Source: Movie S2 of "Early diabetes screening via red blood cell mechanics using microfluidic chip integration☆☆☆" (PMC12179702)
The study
The authors built a PDMS chip with symmetrical hyperbolic (funnel-shaped) channels and membrane valves. Valve switching drives liquid back and forth, so that human red blood cells, diluted 10,000 times in 0.9% saline, are repeatedly stressed without direct mechanical compression.

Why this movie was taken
It documents operation of the chip. If it is Movie S2, 6 valves (three on each side) are opened and closed to displace 15 nL; Movie S1 uses 2 valves and 5 nL. Single transmitted-light view, no fluorescent marker. The two curved lines match the channel walls, closest at the constriction. The "6" is a mark on the chip, meaning not stated. It is not stated whether the small particles are red blood cells or the 10 µm tracer particles used elsewhere. Printed clock 0.000 to 0.150 s; the scale bar length is not given.

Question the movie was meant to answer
How do the liquid and suspended objects behave in and around the constriction during valve operation?

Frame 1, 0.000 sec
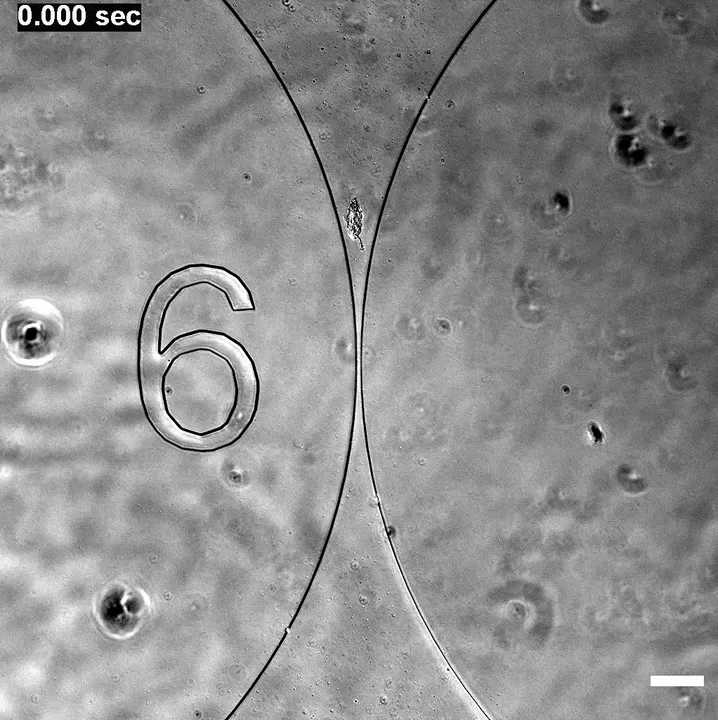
The system is a human red blood cell suspension in a liquid-filled channel that narrows to a throat between two hyperbolic walls. A red cell has no nucleus. It is a flexible bag of haemoglobin whose lipid bilayer is tethered to a spectrin–actin network, and this network lets it stretch and recover, as it must in capillaries narrower than itself. In this chip, valves push liquid back and forth. Because the same volume must pass a shrinking cross-section, liquid speeds up toward the throat, so a suspended cell is pulled lengthwise, with added shear near the walls. Repeating this mimics circulatory loading without squeezing cells directly; this movie tests how liquid and suspended objects behave during a valve stroke.

At time zero, small particles lie scattered in both funnels; they could be red cells, tracer beads or debris. One larger, granular body sits on the midline just short of the throat, its long axis along the channel and a thin tail toward the constriction. It is wider than the throat, so it is probably a clump of cells or debris rather than a single cell. Its alignment would fit earlier flow, but one frame cannot show whether liquid is moving now, or which way.

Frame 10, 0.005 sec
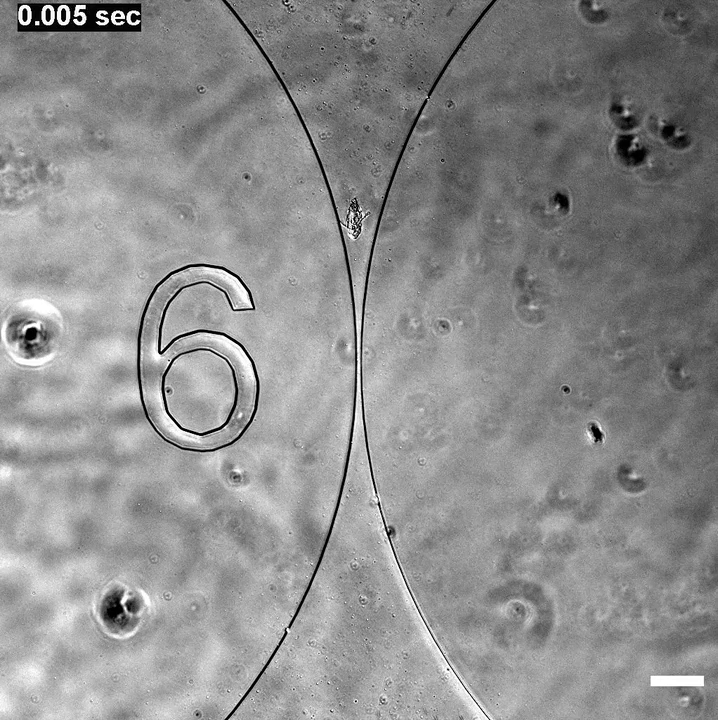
The liquid reverses within these 5 ms and now leaves the throat into this funnel. Two dark suspended objects in the granular body's funnel inch toward the throat at first, stop at about 0.001 s, then move away from it ever faster. The body's thin tail follows the same turn: it points into the constriction, swings sideways by about 0.002 s, and by 0.004 s fine strands slant away from the throat on both sides. Flexible strands take up the local drag within a millisecond or two, so they act as a flow vane, and the moving objects rule out elastic recoil as the whole explanation.

The main mass does not move, so it is probably stuck to the channel floor or roof. Many small particles in both funnels also stay put, so they are probably adhered. At the wide end of the opposite funnel the first faint streaks enter by 0.005 s, as expected if the same liquid is being drawn in there. A free red cell leaving a throat would be shortened along the channel and widened across it, the opposite of its stretch on entry, but no identifiable cell shows this here.

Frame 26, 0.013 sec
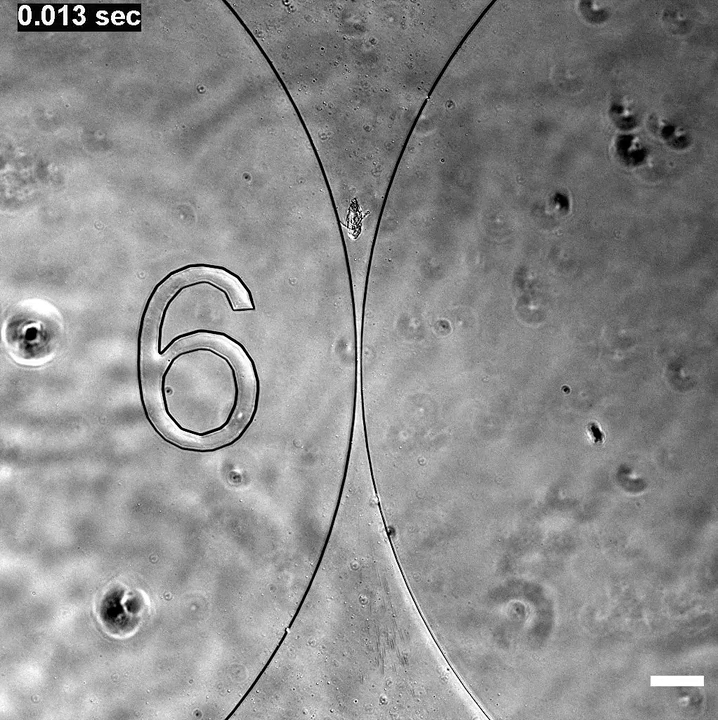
The liquid now visibly carries material toward the throat from the opposite side, which supports the earlier reading that flow leaves into the granular body's funnel. A few scattered streaks lead from about 0.005–0.006 s. The main group of fine, parallel streaks follows into the wide part of the opposite funnel by about 0.009 s, and by 0.013 s it lies nearer the constriction. Its members stay lined up along the converging channel.

If they are red cells, the accelerating flow should be starting to stretch their spectrin-supported membranes along the channel. The streaks cannot prove this, because motion during the exposure would also lengthen them. So many close together is also unexpected at 10,000-fold dilution, so a loosened cluster or tracer beads remain possible.

Round particles nearby stay put as the group advances, so they are probably adhered to the floor or roof. The granular body also holds, its strands still splayed, consistent with sustained flow in one direction.

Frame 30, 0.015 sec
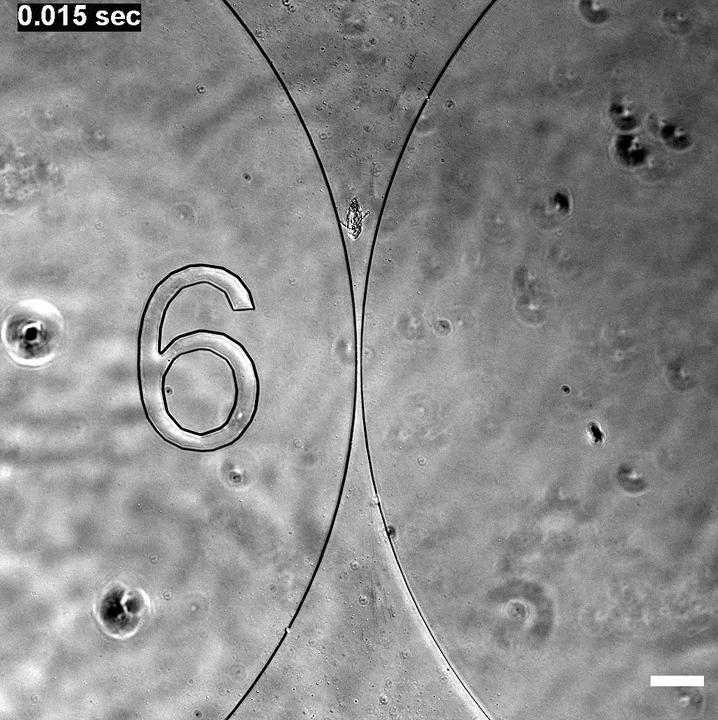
The suspension keeps streaming through the throat, and the leading material now probably emerges beyond it. The streak group moves closer to the constriction and becomes longer, narrower and fainter by 0.015 s, as expected when a front edge in faster liquid pulls ahead of its rear. Over the same 2 ms, faint streaks and pale, box-like smears appear in the funnel holding the granular body, on the same side of the midline as the incoming group. That fits laminar flow, in which suspended objects keep their lateral order, but no object is caught inside the throat, so the link is inferred.

If these are red cells, stretch and exit happen within a few milliseconds. In micropipette studies, red cells take roughly 0.1 s to recover shape, so diverging flow would reshape them here before the spectrin network could relax them. Blur still hides individual shapes. The granular body's unchanged, splayed strands indicate that the stroke has not reversed.

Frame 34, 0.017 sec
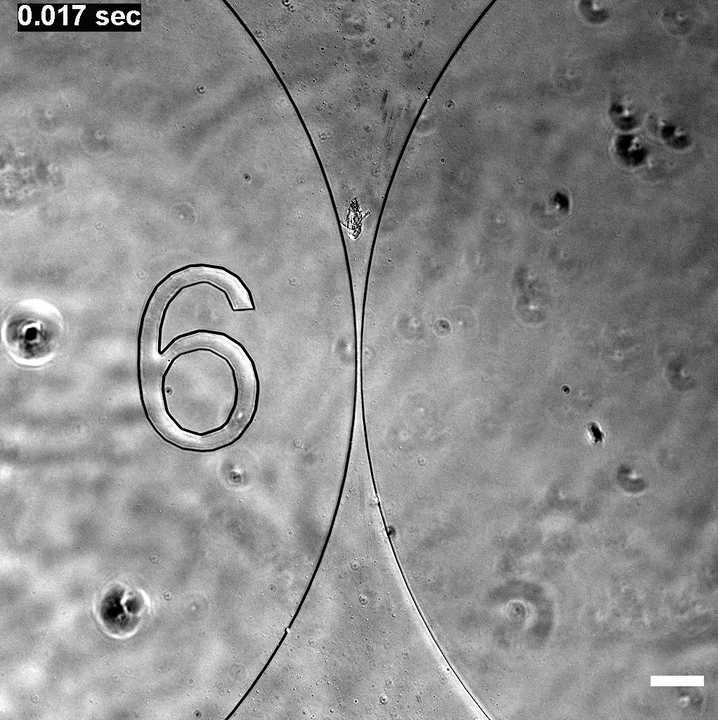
The group of suspended objects has now largely crossed the throat, which strengthens the link that was only inferred at 0.015 s. The funnel it came from empties to a few faint traces near the constriction, while many dark, separate streaks collect beyond the granular body, fanning out on the same side of the midline. Their path squeezes between that body and the wall, so it narrows the channel without blocking it.

The streaks are long and pale close to the throat but short and dark farther out, as expected when liquid slows in a widening channel. Less blur during exposure probably explains most of this. If they are red cells, diverging flow should also be compressing them lengthwise, but no cell outline is resolved to show it. The still-splayed strands suggest that the stroke continues in the same direction.

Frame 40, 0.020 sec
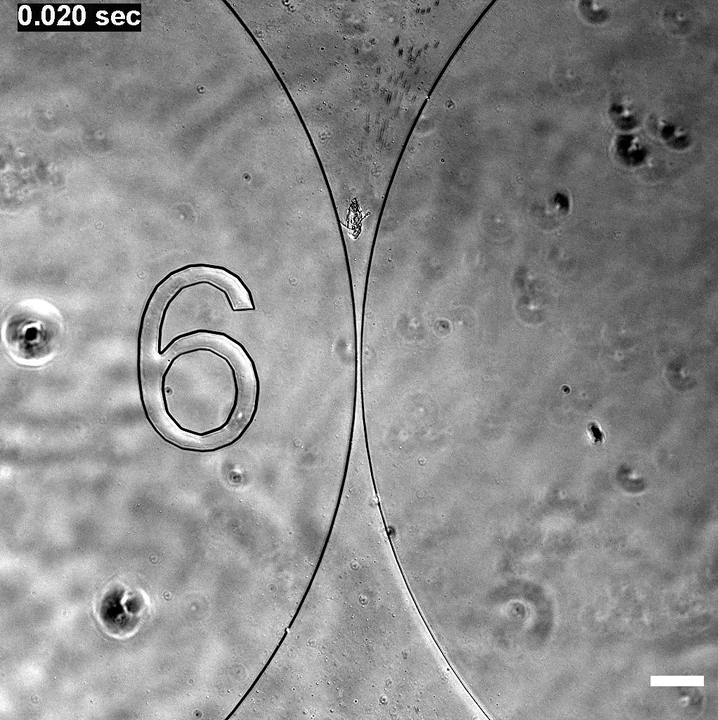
The main group of suspended objects has now passed the throat and is spreading out in the funnel that holds the granular body. By 0.020 s the dense streaks on the upstream side have gone, leaving only a few single stragglers still moving toward the constriction. Many more separate dark objects lie downstream, still mostly on the side of the midline they arrived on. The group extends back almost to the granular body. Liquid drags objects at different speeds depending on their depth and distance from the walls, so this trailing spread is expected.

Near the body, objects leave shorter streaks than those at about the same place at 0.017 s, because the valve stroke is weakening. With the changing channel width allowed for, object speed has fallen to roughly two thirds of its peak. The strands stay splayed, so nothing shows a reversal.

If these are red cells, those farthest out are probably already past the strongest stretching and compression. Their compact, dark look mainly reflects less motion blur, so it does not show that their membranes have recovered shape.

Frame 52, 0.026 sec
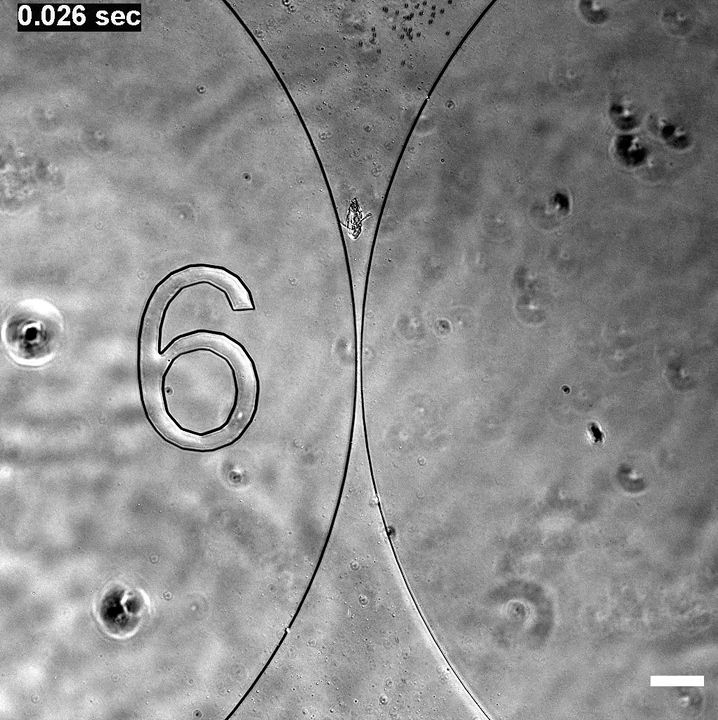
The suspended objects keep moving away from the throat into the widening funnel, but they slow sharply. The rear of the main group clears the granular body within the first 2–3 ms, then advances much less per millisecond. Spreading the same flow over a larger cross-section explains part of this slowing. The stroke itself is also dying down: with channel width allowed for, objects in both funnels now move at a little under half the peak rate. Nothing has reversed. The strands have barely swung, so they seem to respond little while drag is still strong.

By 0.026 s the streaks have become compact, roughly round dots of similar size, which suggests that much of their earlier length was motion blur. If they are red cells, they show no obvious lasting elongation about 10 ms after the throat. That is short compared with passive membrane recovery, so diverging flow may have helped reshape them, or they were never strongly stretched. Rigid tracer beads would look the same.

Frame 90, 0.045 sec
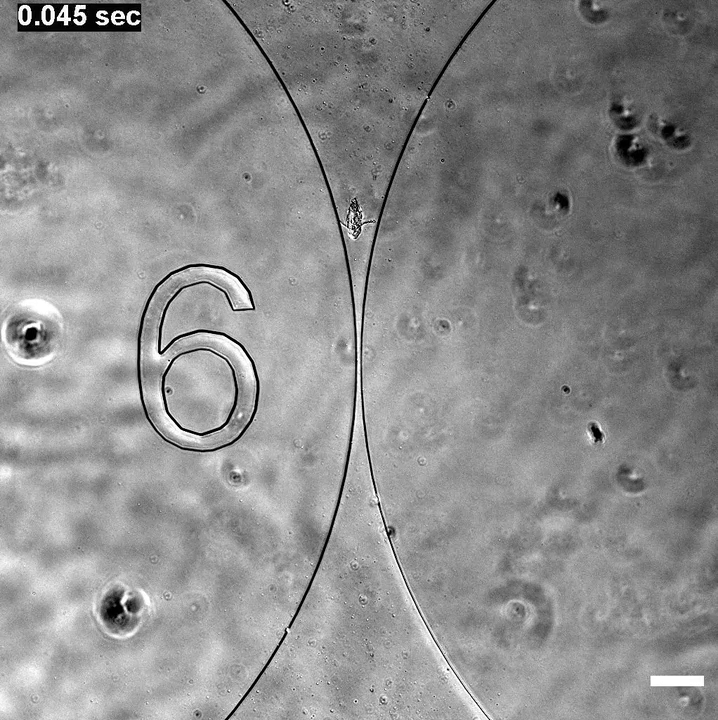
The outward stroke keeps weakening but does not stop. With channel width allowed for, suspended objects slow from a little under half the peak rate at 0.026 s to about one sixth by 0.045 s, and the decline is smooth, roughly halving every 12 ms. That looks like stored pressure draining through the narrow throat, perhaps from the elastic chip or tubing, though nothing here measures pressure. The granular body's side strands report the same decline: still swept back from the throat at 0.026 s, they swing out until one lies almost straight across the channel by 0.045 s, as bent elastic strands would when drag eases.

The main group drifts on and leaves the view by about 0.033 s. Single stragglers still come through: a few emerge past the body after about 0.028 s and creep outward, while others in the opposite funnel drift toward the throat. All move in the outward direction, so there is no backflow. If they are red cells, these late ones cross in much slower liquid than the main group did, so they are probably stretched less. The many particles that hold position while these objects pass are probably adhered.

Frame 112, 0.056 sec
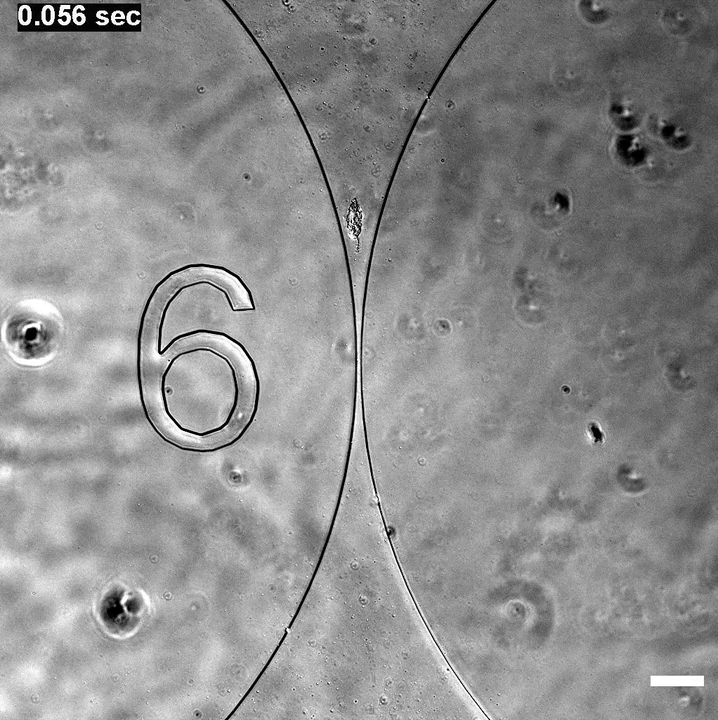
The valve stroke now reverses abruptly, drawing liquid from the granular body's funnel back into the throat. Outward flow never paused: single suspended objects in both funnels still creep outward at about a tenth of the peak rate at 0.051 s, stop at about 0.052–0.053 s, and then run the other way, close to full speed within about 3 ms. The strands change with them. They lie almost straight across the channel until about 0.053 s, are lost to blur by 0.054 s, and by 0.055–0.056 s a thin tail points into the constriction, as at time zero. The body itself holds against both directions, which strengthens the case that it is stuck.

So sudden a turn is expected when valves impose the flow and liquid at this scale has little inertia. The outward stroke lasted about 52 ms, strong at first and weak at the end.

The main group has not yet returned. If its members are red cells, the reversal begins less than 40 ms after they left the throat, sooner than the roughly 0.1 s time constant reported for recovery from extensional stretch (PMC8303182), so incomplete relaxation might carry over between cycles.

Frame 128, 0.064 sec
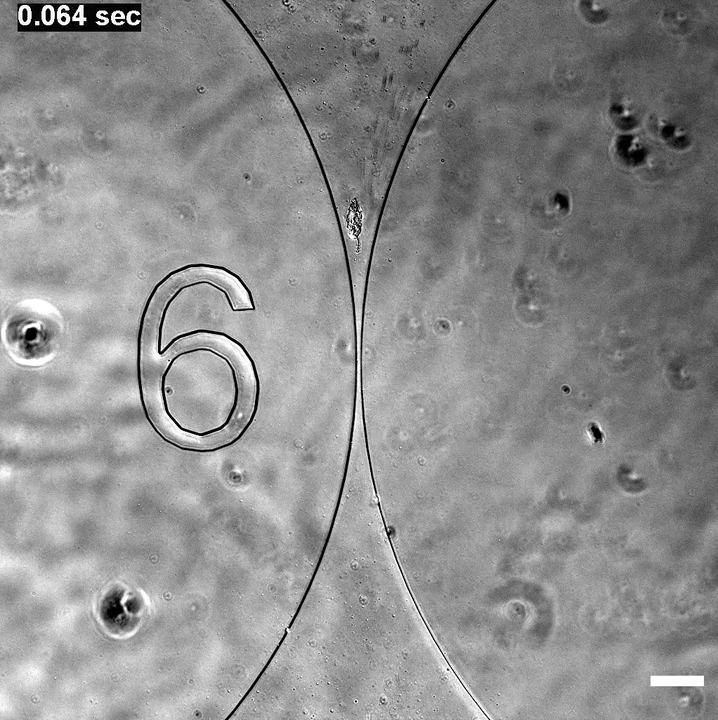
The reversed stroke now carries the main group of suspended objects back toward the throat. They re-enter the view at about 0.057–0.058 s from the wide end of the granular body's funnel, and by 0.064 s the leading ones are level with its near end, on the side of the midline where the earlier group left. This is probably the same group: near-reversible laminar flow would bring objects back along similar paths, though they were out of view for roughly 25–30 ms.

The compact group draws out into a long, thin file as its front moves into faster, converging liquid and its rear lags. The front streaks also lengthen and fade, at least partly through motion blur. If these are red cells, their membranes are beginning a second lengthwise pull some 45 ms after the first, with shape recovery possibly incomplete.

The tail stays pointed into the throat, so this stroke continues; no member of the group has visibly crossed yet.

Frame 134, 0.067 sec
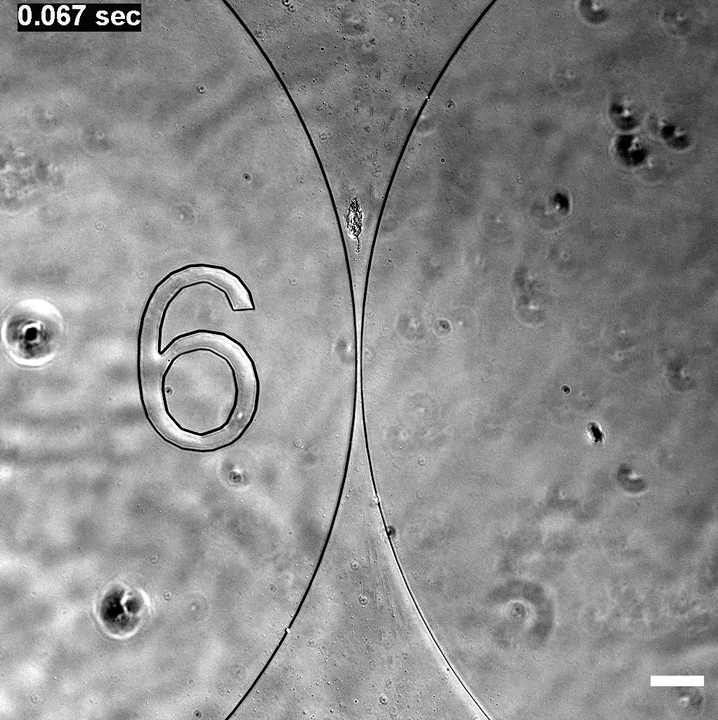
The reversed stroke now carries the leading suspended objects back through the throat, completing the round trip that was only beginning at 0.064 s. The file beside the granular body thins between 0.065 and 0.066 s and is nearly gone by 0.067 s, while faint, long streaks appear in the funnel the group first came from. They fan out on the same side of the midline, as laminar flow predicts, although no object is resolved inside the throat itself. A few streaks remain in the wide part of the granular body's funnel, so the rear of the group is still arriving.

If these are red cells, they have now been stretched on entry and shortened on exit twice, in opposite travel directions, about 50 ms apart. That is probably too short for full passive shape recovery, so spectrin-network strain could persist between passes, but blur hides individual shapes. The body's tail still points into the throat, consistent with continuing flow.

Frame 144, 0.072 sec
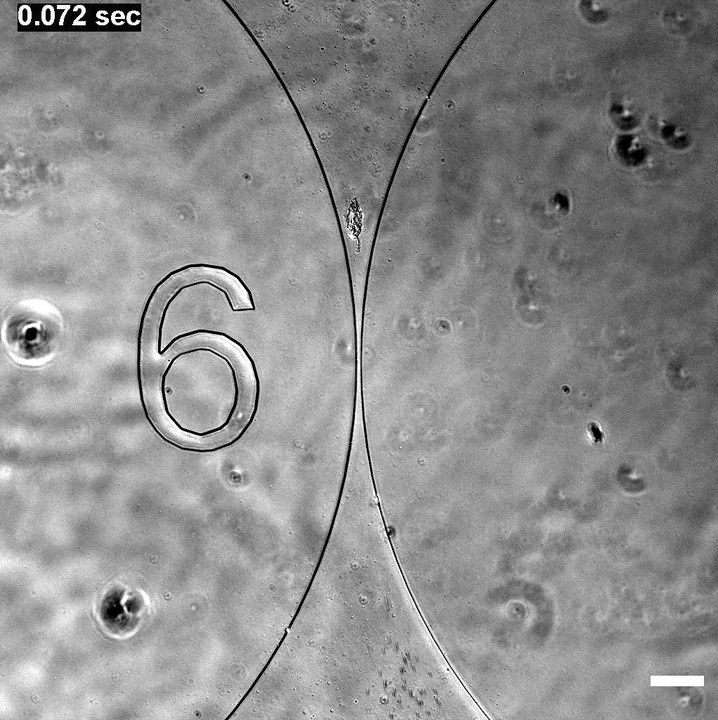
The suspended objects complete their return through the throat and regather in the funnel they first came from, so the reversed stroke has largely undone the outward one. The last stragglers are gone from beside the granular body. In the other funnel, long faint streaks at 0.067 s become a cluster of short, dark, separate objects by 0.070–0.072 s, still on the same side of the midline. The front slows in the widening channel while the rear catches up, turning the drawn-out file back into a compact group.

Its advance slows clearly after about 0.069 s. The widening channel explains some of this, but the stroke is weakening too: with channel width allowed for, objects now move at about half this stroke's peak rate, much as they did at the same stage of the outward stroke. The body's tail still points into the throat, so flow has not reversed.

If these are red cells, diverging flow should now be shortening them lengthwise. Their remaining elongation along the flow could be residual blur, so it does not demonstrate lasting membrane stretch.

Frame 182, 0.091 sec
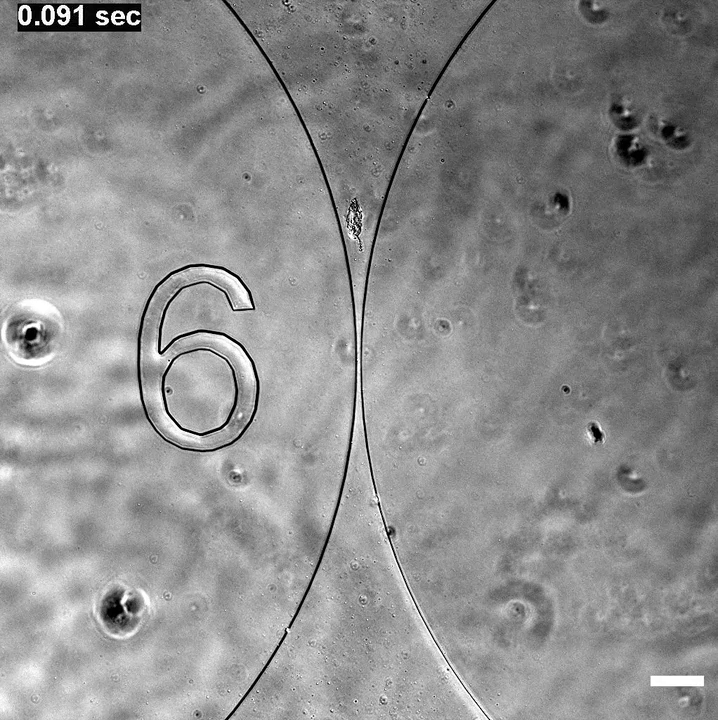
The reversed stroke weakens smoothly but keeps running. With channel width allowed for, suspended objects slow from about half the peak rate at 0.072 s to about one sixth by 0.091 s, the same gradual decline as in the outward stroke. The main group drifts on into the widening funnel it first came from; most of it leaves the view by about 0.080 s and the last few objects by about 0.088 s. None turns back by 0.091 s. The granular body's tail still points into the constriction, though it now tilts slightly off the midline, as a flexible strand might when drag eases.

Two dark dots enter the wide part of the granular body's funnel from about 0.082 s and creep steadily toward the throat, side by side, which shows directly that flow persists. They are probably the rear of the suspended material, moving in liquid so slow that it would hardly stretch a red cell.

If the departed objects are red cells, they are again under little stress. Roughly 20 ms have passed since their second transit, so passive membrane recovery may be incomplete, and it would now continue out of view.

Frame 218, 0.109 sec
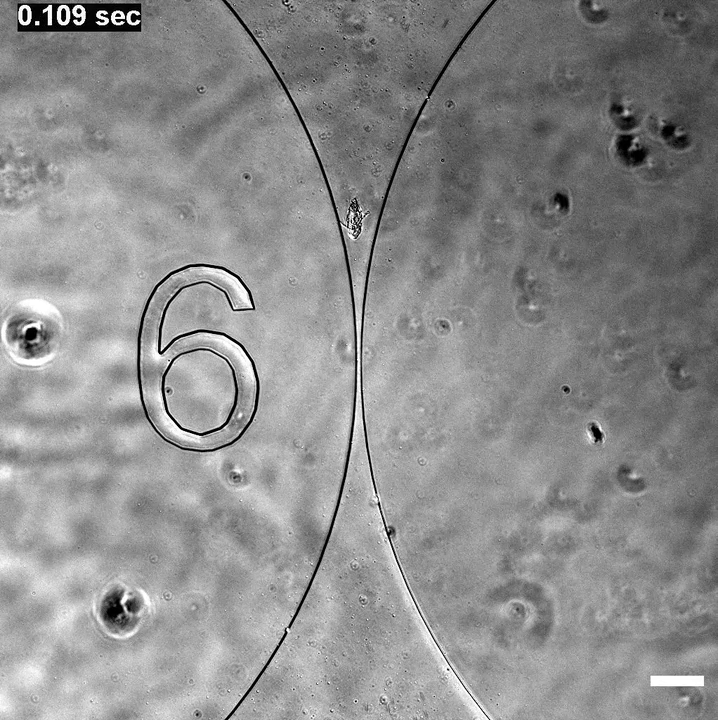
The valve stroke turns round again, so liquid now leaves the throat and spreads into the granular body's funnel, as in the first outward stroke. The two suspended objects that were creeping toward the throat slow to under a tenth of the peak rate, stop at about 0.104 s, and then run back outward. The body's tail still trails toward the constriction until about 0.104 s, swings sideways by 0.105 s, and by 0.107 s strands splay to both sides and slant away from the throat. The body itself stays anchored.

Similar turns came at about 0.001 s and 0.052–0.053 s, so each half-stroke lasts about 50 ms and a full cycle about 103 ms, consistent with timed valve switching. Each turn is abrupt after a long, slow decline, so flow is never absent for more than about a millisecond.

By 0.109 s the first faint streaks are already re-entering the wide end of the opposite funnel, so the departed group is probably on its way back. If its members are red cells, they have had about 40 ms since their second transit, again probably less than full passive shape recovery needs. A third pass could therefore begin with some membrane strain remaining.

